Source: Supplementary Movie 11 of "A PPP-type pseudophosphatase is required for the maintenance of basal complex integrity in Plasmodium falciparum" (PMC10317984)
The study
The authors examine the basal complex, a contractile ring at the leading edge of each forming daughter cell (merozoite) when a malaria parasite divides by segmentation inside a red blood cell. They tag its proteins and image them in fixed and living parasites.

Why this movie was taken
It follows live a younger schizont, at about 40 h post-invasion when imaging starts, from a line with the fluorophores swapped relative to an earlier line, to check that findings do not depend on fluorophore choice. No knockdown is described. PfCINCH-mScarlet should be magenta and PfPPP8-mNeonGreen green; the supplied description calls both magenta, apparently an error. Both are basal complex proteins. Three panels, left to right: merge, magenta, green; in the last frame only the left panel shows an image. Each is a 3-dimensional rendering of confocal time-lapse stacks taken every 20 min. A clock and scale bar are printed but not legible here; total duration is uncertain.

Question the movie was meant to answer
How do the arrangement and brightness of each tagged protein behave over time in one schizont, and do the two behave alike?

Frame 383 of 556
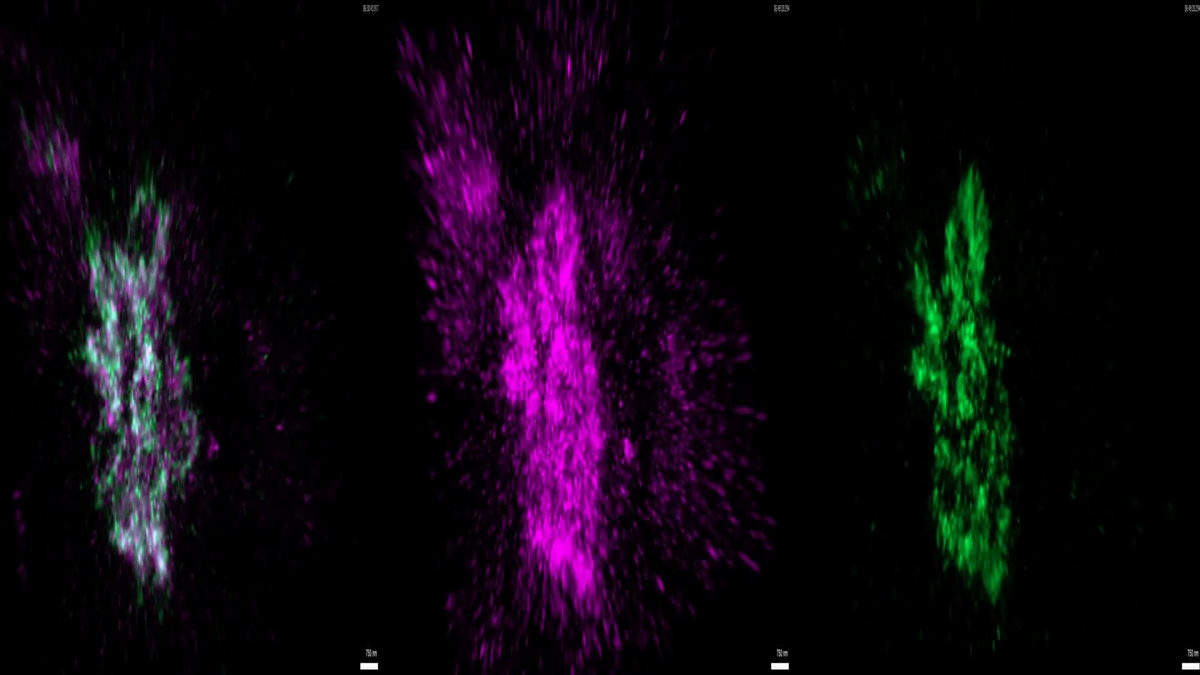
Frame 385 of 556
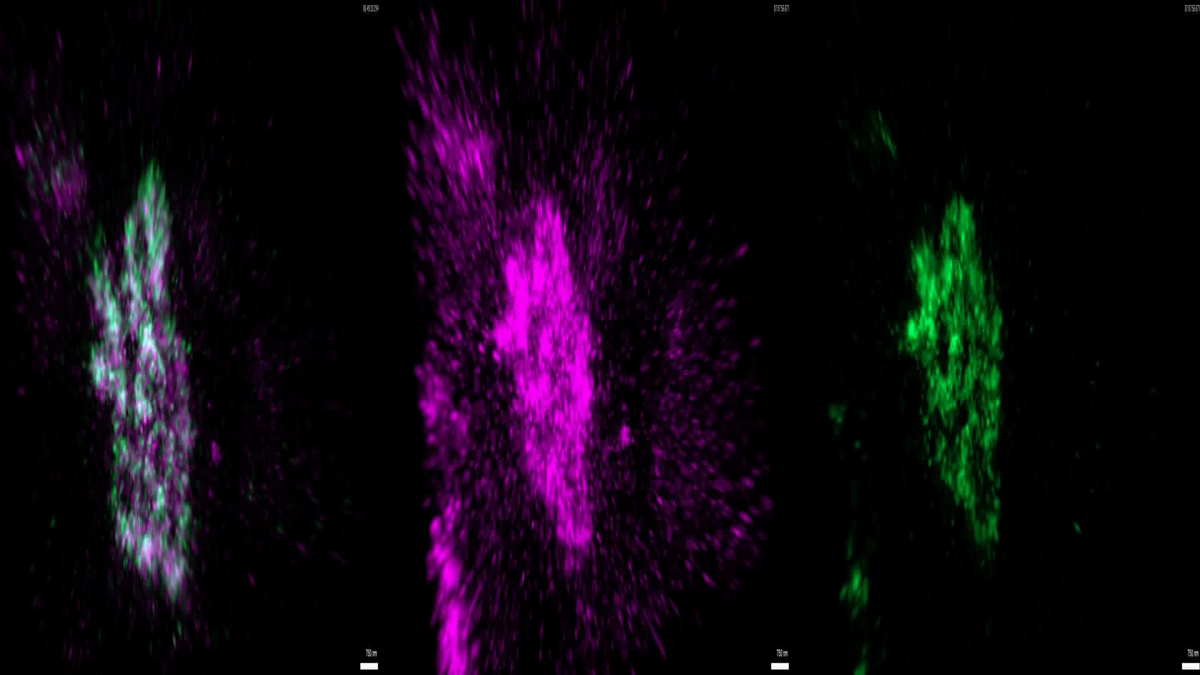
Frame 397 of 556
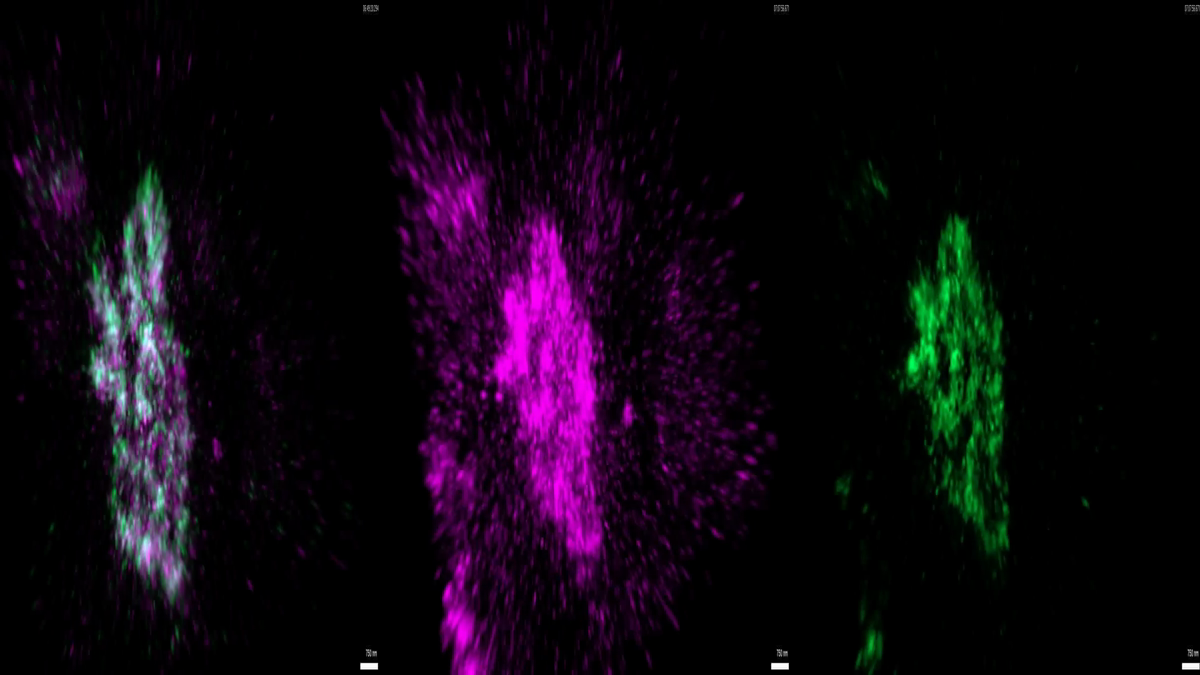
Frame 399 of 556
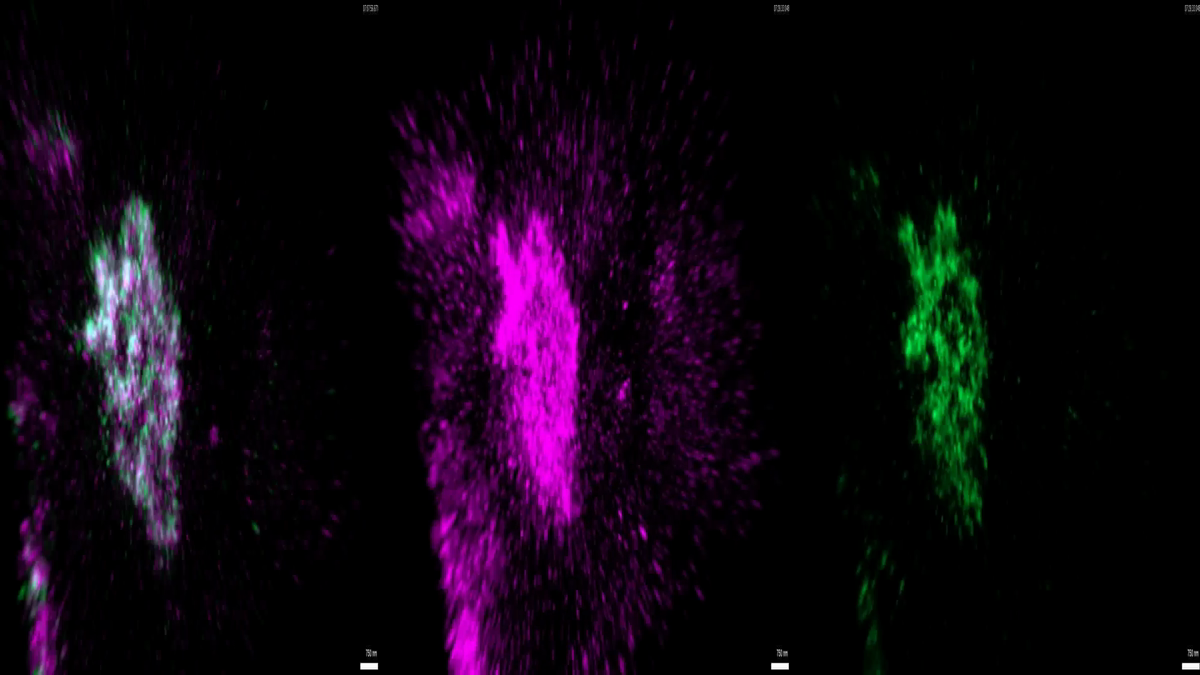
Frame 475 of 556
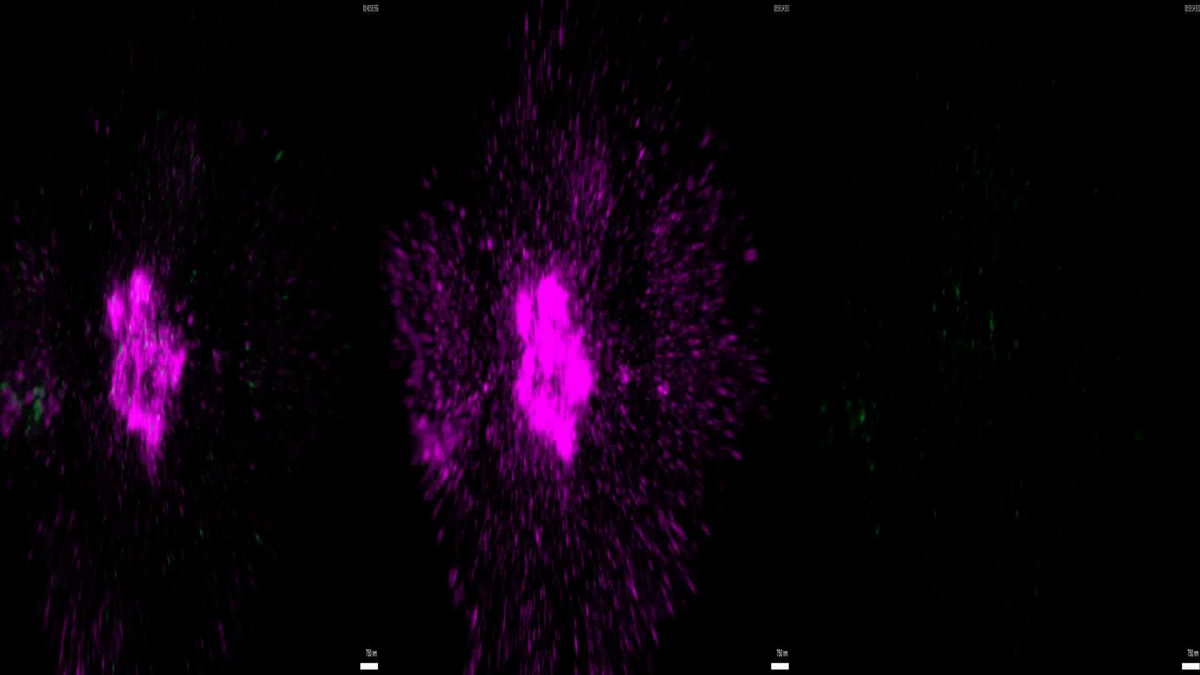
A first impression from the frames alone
PfPPP8 is lost after compaction has begun, while PfCINCH stays. Seen: the layer steps shorter from frame 385 while PfPPP8 is still bright. PfPPP8 then drops from a mesh (frame 419) to a sparse mesh (434), grains (450) and almost nothing (465), while PfCINCH stays intense. The order suggests PfPPP8 loss follows the start of compaction rather than triggering it. Inference: tension, ring closure or a late signal may release or degrade PfPPP8, and removing a phosphatase-family protein could let phosphorylation rise for final constriction. Loss of detection is seen; the mechanism is not. A changed environment quenching mNeonGreen is a further alternative.

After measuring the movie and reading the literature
PfPPP8 vanishes as rings contract; already published
As the parasite's division rings shrink, one ring protein (PfPPP8) fades to background within about an hour and a half while another (PfCINCH) stays bright, which is what the source paper reports and plots for this same cell.

The claim that PfPPP8 loss is triggered by compaction, or itself permits final constriction, is untested: no inhibitor, stabilised protein or faster imaging is available here. What can be checked is loss and order.

In a segmenting malaria parasite the basal complex rings grow, then contract to pinch off daughters. Loss of PfPPP8 with PfCINCH kept is seen in 4 of 4 contracting cells (this movie and Movies 7, 8, 10). Here, from frame 382 to 397, the layer shortens from 385 to 323 px while PfPPP8 brightness holds (62.8 to 67.6) and its ratio to PfCINCH barely moves (0.480 to 0.469). The ratio then falls to 0.013 by frame 472. PfCINCH brightens and partly clips.

The order, compaction then steep loss, holds in 2 of 4 cells, both with PfPPP8-mNeonGreen. In Movie 10 the camera turns, but Supplementary Fig. 12c shows a smaller layer still bright in PfPPP8 at 1:20 and dark at 2:00. The two mCherry cells speak against it: PfPPP8 declines before clear shortening, perhaps through bleaching. In this movie too the ratio fell earlier, 0.633 to 0.432, mainly because PfCINCH rose, and PfPPP8's projected sum dropped 12% at the first compaction step alongside PfCINCH's 10%. In Movie 9, barely contracting, PfPPP8 is not lost but its sum falls by more than half, although the paper plots it as about flat.

Bleaching does not explain the final loss: in Movie 7 the older cell falls from 1.75e6 to 4.6e4 while its younger neighbour, in the same field, rises from 0 to 4.0e5. Quenching of mNeonGreen does not either, because mCherry on PfPPP8 is also lost. The paper's V5 staining and blots agree.

It is already published. The text describes this cell's decline once contraction begins at 7:20, Supplementary Fig. 12e plots it, Fig. 6 is titled with it, and Fig. 13 models it. Expansion microscopy has PfPPP8 present in early contraction. Degradation is inferred from the blot. A simple loss of phosphatase activity conflicts with the paper's inactive pseudophosphatase; the authors suggest release of a trapped substrate. Related proteins PfSLACR and PfMyoJ leave merozoites but are not degraded, and Toxoplasma BCC4 leaves when division ends. A handling note: the merge panel lags the others by one acquisition from about frame 369.

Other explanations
1. Photobleaching as main cause (about 2%): tested in Movie 7, where in the same field the older cell falls 1.75e6 to 4.6e4 while the younger rises from 0 to 4.0e5; this movie's PfPPP8 holds for hours, then falls. Against my dismissal: slow early mCherry decline in Movies 7 and 8, and Movie 9's PfPPP8 sum falling 1.19e6 to 4.8e5 may include bleaching, although the paper's own plot of Movie 9 is about flat. 2. mNeonGreen quenching (about 1%): mCherry on PfPPP8 is lost too and mNeonGreen on PfCINCH is not; V5 stain and blot agree. 3. Release and dispersal without degradation (about 5%): the arrest-lane blot speaks against it, but a dim diffuse pool would be invisible here and the blot does not time single cells. 4. Display or projection artefact: unlikely, since PfPPP8 goes to about 3% while PfCINCH in the same mask brightens; it can affect the small early changes. 5. Lost phosphatase activity raises phosphorylation (under 5%): conflicts with no detectable activity of the recombinant phosphatase domain.

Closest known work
Nearest: PMC10317984, the source (opened, passages and figures): same cell, same proteins, same conclusion. Left as new: only an explicit lag of one to two acquisitions in two cells, already readable from its figures, and the panel offset in the movie file. PMC11175456 (opened, passages): PfSLACR and PfMyoJ leave individual merozoites but stay in the schizont, not degraded. PMC9360017 (opened, passages): Toxoplasma BCC3 and BCC4 disappear as division ends; other proteins, other organism. PMC6522492 and PMC8653832 seen in search only.

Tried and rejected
Sums and sizes before about frame 300: camera turns and zooms. Merge-panel timing: one acquisition late. First ratio script failed on panel widths and was rewritten. Movie 10 heights: the view turns between time points, so its order rests on visible size and on Fig. 12c. Speck as landmark: unstable. Movie 8 heights after frame 322: merozoites disperse. My earlier statement that Movie 9 PfPPP8 rises was incomplete: it rises, then its sum falls. My earlier 60-70% size threshold is withdrawn.

